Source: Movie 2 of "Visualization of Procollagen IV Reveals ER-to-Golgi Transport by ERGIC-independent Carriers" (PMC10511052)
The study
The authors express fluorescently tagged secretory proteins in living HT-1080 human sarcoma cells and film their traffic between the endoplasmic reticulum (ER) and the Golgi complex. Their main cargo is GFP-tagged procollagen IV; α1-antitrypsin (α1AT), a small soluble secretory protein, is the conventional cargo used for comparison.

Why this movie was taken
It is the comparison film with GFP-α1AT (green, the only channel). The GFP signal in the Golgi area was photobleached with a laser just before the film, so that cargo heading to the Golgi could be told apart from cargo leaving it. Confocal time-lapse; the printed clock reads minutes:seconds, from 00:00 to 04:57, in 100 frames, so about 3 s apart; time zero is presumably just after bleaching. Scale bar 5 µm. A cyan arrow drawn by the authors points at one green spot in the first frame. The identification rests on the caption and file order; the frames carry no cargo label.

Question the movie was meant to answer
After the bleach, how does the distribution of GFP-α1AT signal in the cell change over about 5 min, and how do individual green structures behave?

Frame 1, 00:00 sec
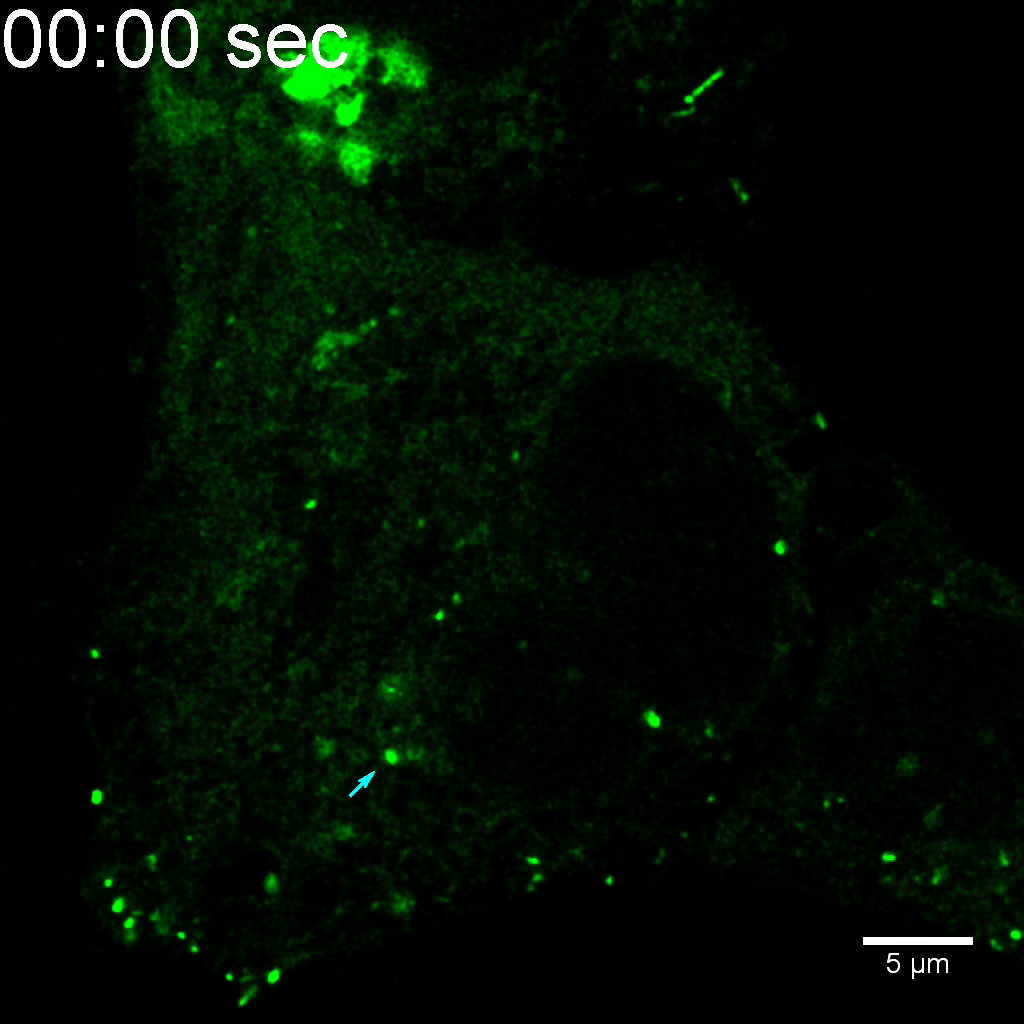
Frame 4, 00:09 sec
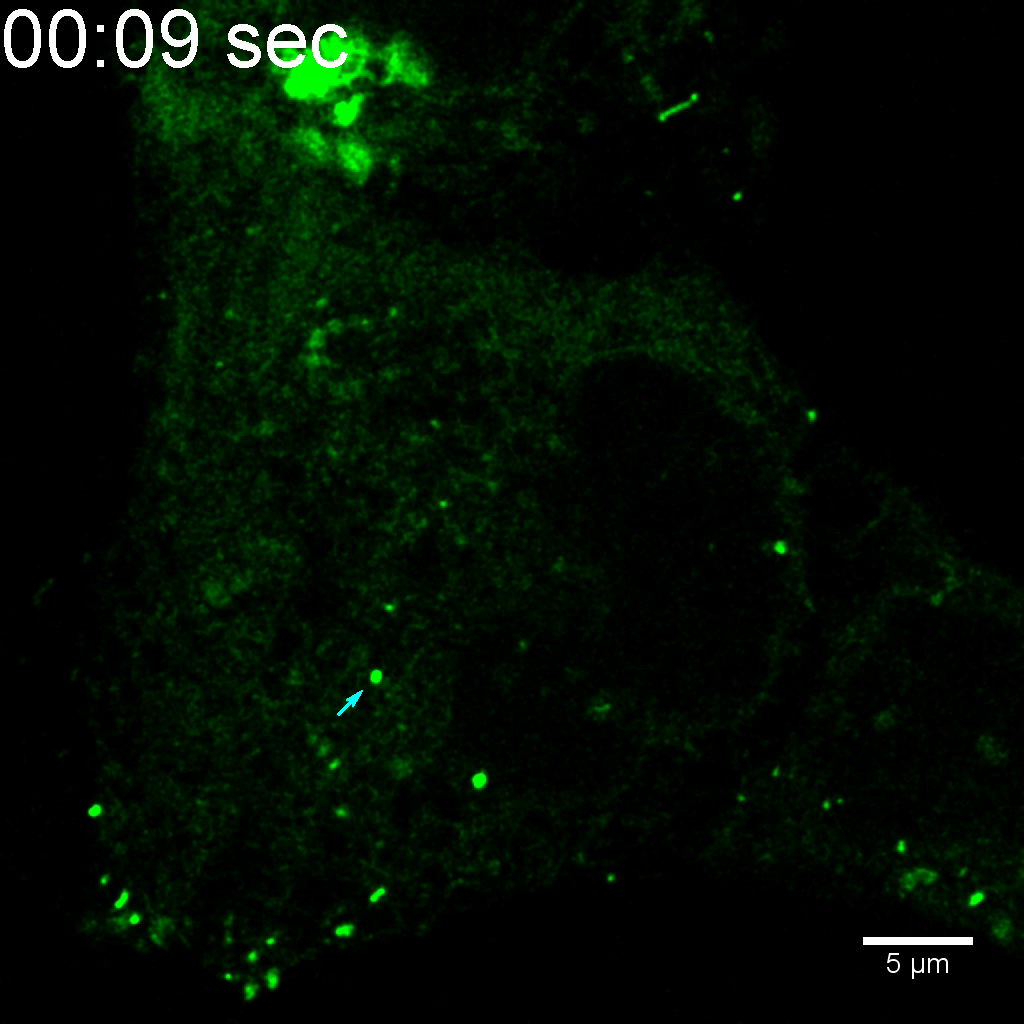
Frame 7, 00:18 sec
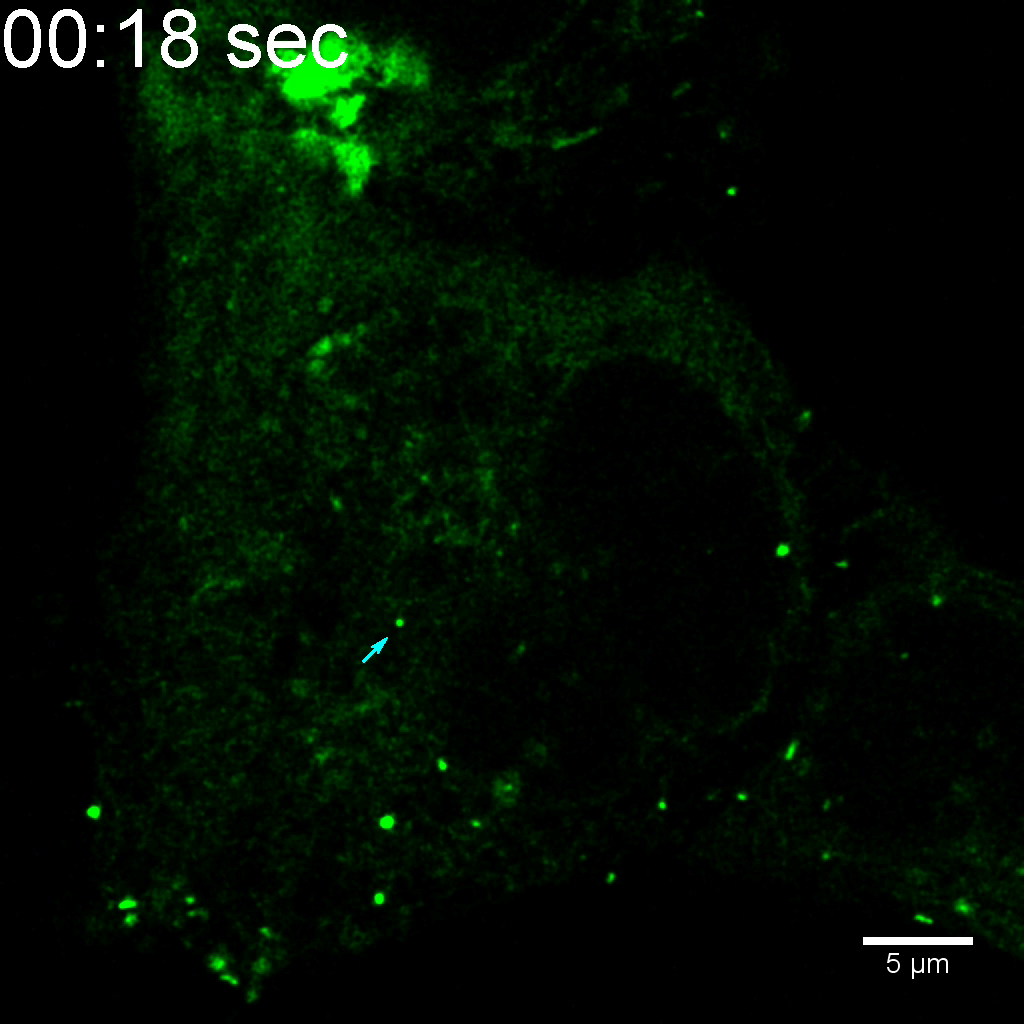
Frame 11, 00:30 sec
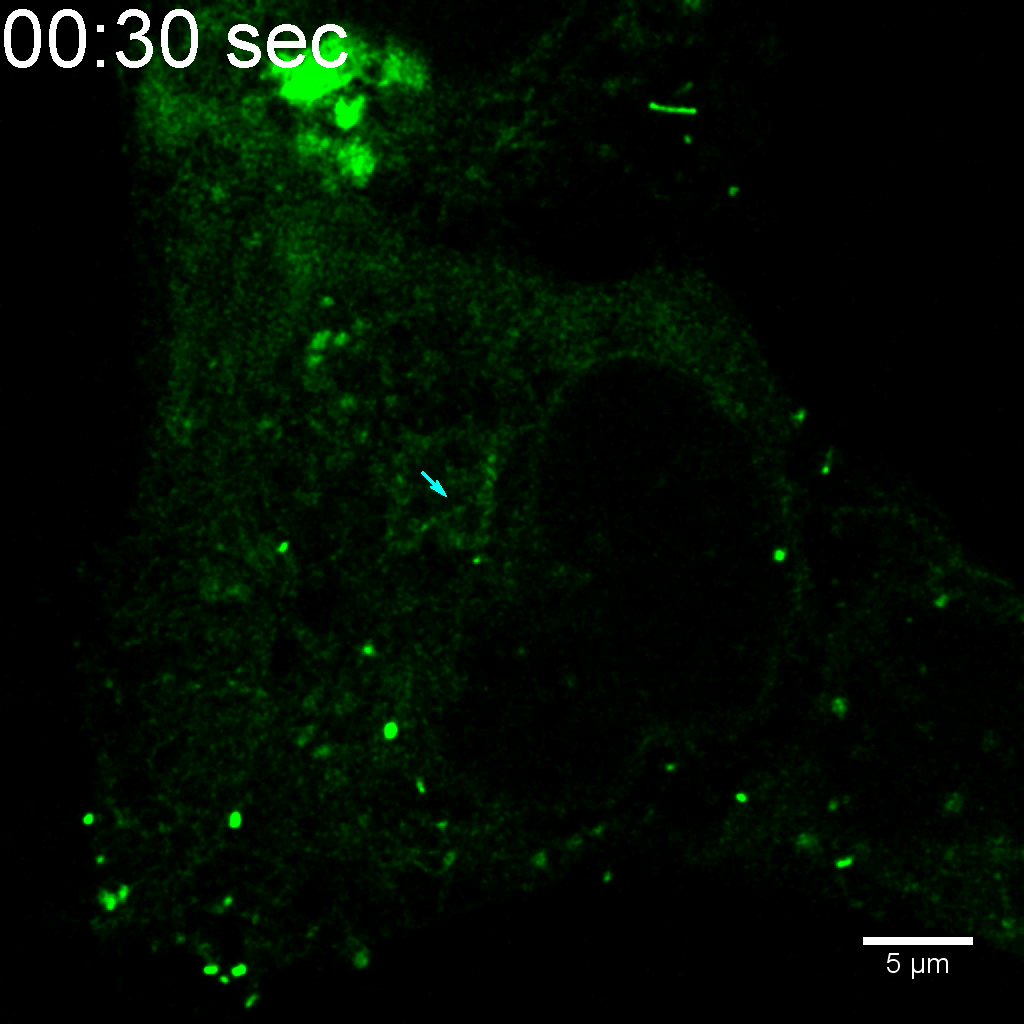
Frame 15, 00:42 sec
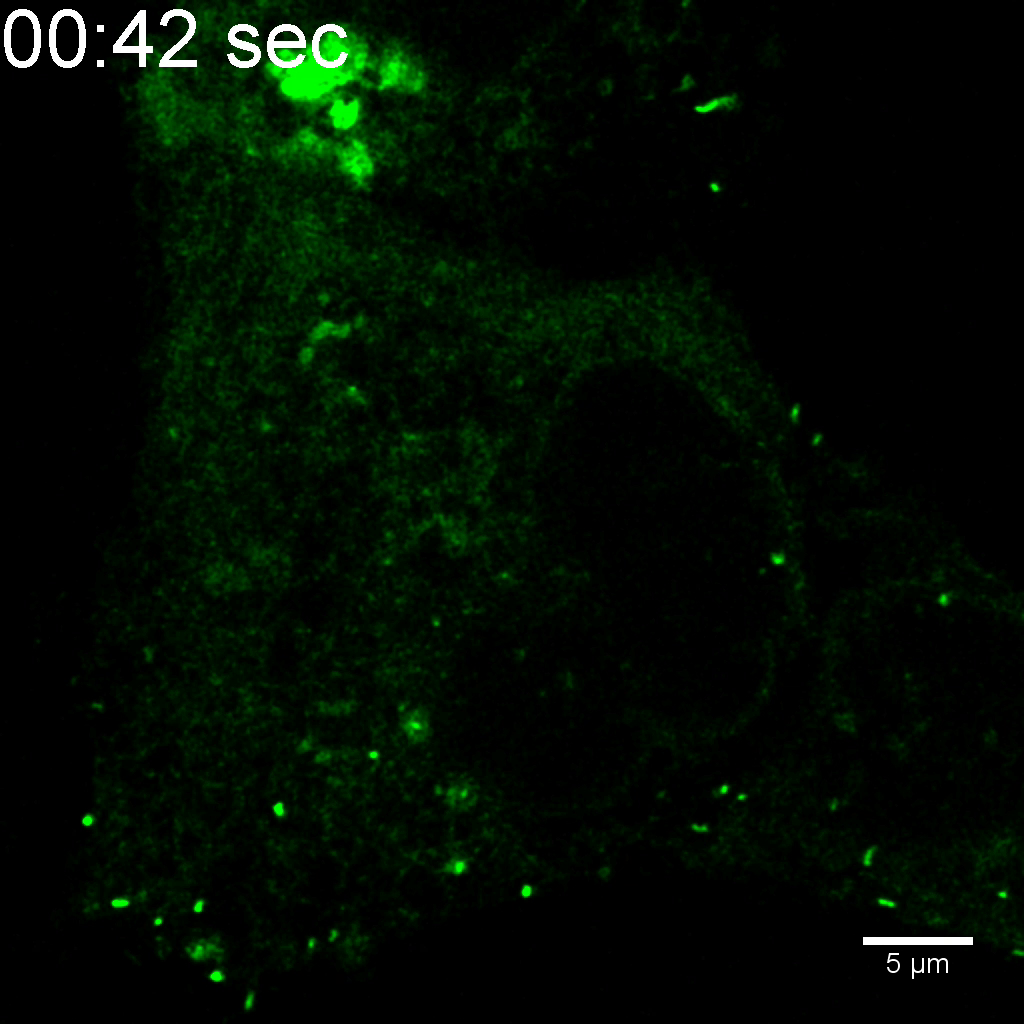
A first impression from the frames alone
Bright carriers disappear from the bleached cell but not from the right-hand neighbour. Seen: bright puncta are abundant in the lower cell at the start, scarce by about 02:40 and remain scarce, although a few reappear from 03:42. The right-hand neighbour keeps its number. Inference: most bright puncta may be pre-bleach Golgi-derived carriers whose successors are dim, so their decline could give a peripheral residence time for α1AT carriers. Reduced secretion input from laser damage, altered cell shape or a focus change could also contribute.

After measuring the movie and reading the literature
Bright secretory dots thin out in one cell
In the one cell whose Golgi was bleached, bright secretory dots in the lower part fell by about 70% in five minutes while one neighbour kept its few dots, but a second neighbour and a cell filmed with no described bleaching lost dots too, so the bleach is not shown to be the cause.

The test that would settle this finding, a mock bleach or the same cargo filmed without bleaching, is not among the paper's movies. The nearest substitutes mostly went against the first reader's inference, so I keep the observation and not the cause.

Vesicles already outside a bleached Golgi should stay bright until they fuse, and later ones should be dim. The bright dots of the bleached cell might therefore vanish while a neighbour's persist.

What is seen, in one bleached cell of one: bright spots in its lower part fall from about 15 to 3.4 per frame, late/early ratio 0.29. The right neighbour stays at about 5, ratio 1.04, a small sample. Planted spots are recovered equally well early and late, raising the early threshold to allow for ER dimming leaves a threefold difference, and neighbour ER is stable (ratio 0.95). No clear return of spots follows from 03:42.

What speaks against the bleach as cause: of three unbleached cells where bright spots could be counted, only the right neighbour keeps them. The top-right cell loses its handful. In Movie 4, whose legend describes no bleaching, peripheral spots fall to 0.44-0.57 of the starting number in matched five-minute windows, with a steady Golgi. That control is imperfect: its cargo is procollagen, released as a wave, under a wide pinhole. The fall in Movie 2 is deeper, but one cell of each cannot show that the difference matters.

Plane or shape change also contributes doubt. ER signal in the same region drops by a third and its texture changes. Yet spots disappear from tiles where ER is best kept, and spot number does not follow ER once the trends are removed, so this is probably not the whole story.

Other measurements that do not help: tracks show no outward flow, and last so few frames that apparent starts and ends carry no information about supply. The decline is stepped with a rebound. A residence time cannot be drawn from it. Matching arrows places film zero about 41 s after the bleach, so the first part of any decay is missing.

Suppl. Fig. 3 shows this cell before and after, with fewer lower-left spots at 6 min; the text read gives no count. Nearest opened work measures Golgi entry and exit of GFP-albumin at 3-4 min, which makes a gap in bright output plausible. What remains new is one cell's peripheral count. Interrupted supply leads at about 40%, ordinary fluctuation follows at 30%.

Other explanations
1. Ordinary fluctuation or draining of the peripheral pool, independent of bleaching: about 30%. For: Movie 4 loses 43-56% in matched 5-min windows with a steady Golgi; top-right cell also loses. Against: Movie 4 cargo is procollagen IV released in a wave by ascorbate, pinhole 7 AU; top-right cell has 1-5 objects; right neighbour stable.
2. Change of plane or cell shape in the bleached cell: about 20%, and likely contributes. For: ER down 34%, texture and edges change, 0.5 AU pinhole stated for vesicle-size imaging, raw spots/ER correlation 0.76. Against: spots fall in ER-stable tiles, detrended correlation 0.07, unchanged spot width, top bright structure correlation 0.93-0.98.
3. Laser damage slowing secretion: about 5%. Golgi refill argues against a general block; no mock bleach.
4. Spots mainly ER-to-Golgi carriers: about 5%. For: the authors' arrowed vesicle moves inward; early tracks at 45-px linking 14 inward, 11 outward. Against: peripheral location.
5. Acquisition bleaching or detection artefact: rejected (neighbour ER ratio 0.95; planted spots).

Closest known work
Nearest opened: PMC4070021 (passages). GFP-albumin in HeLa; Golgi entry and exit half-times of about 3-4 min by photobleaching. Same: small soluble cargo, Golgi bleach. Differs: measures the Golgi, not peripheral carriers. What is left as new: only the peripheral count in one alpha1AT cell, with cause untested.
PMC10511052 (source, opened): same cell and film, loss visible in stills, not counted.
PMC7710357 (passages): Rab6/NPY carriers fuse mostly at the periphery by TIRF; no Golgi-bleach depletion in the passages read.
PMC6605799 (abstract and one passage): secretion hotspots near focal adhesions; no bleach depletion found.
PMC11930776 (passages): same lab, Golgi bleach used for ER-to-Golgi carriers; no peripheral decline in the passages read.
PMC10041652 (abstract; word search in the paper gave no match): exocyst loss makes cargo accumulate in post-Golgi carriers.

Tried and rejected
- Threshold or sensitivity explanation: rejected.
- Acquisition bleaching: rejected.
- Plane change as the whole explanation: not supported by ER-stable tiles, but those hold few spots.
- Birth/death rates as evidence for reduced input: withdrawn, tracks too short.
- Direction of travel: balanced and dependent on linking distance.
- Residence time from tau or track length: not supported.
- Movies 1, 3, 7 as replicates: begin too late after bleaching.
- Movie 5 as a second control: whole-field count with a sudden step (45.7 to 26.4) and ER texture included, given little weight.

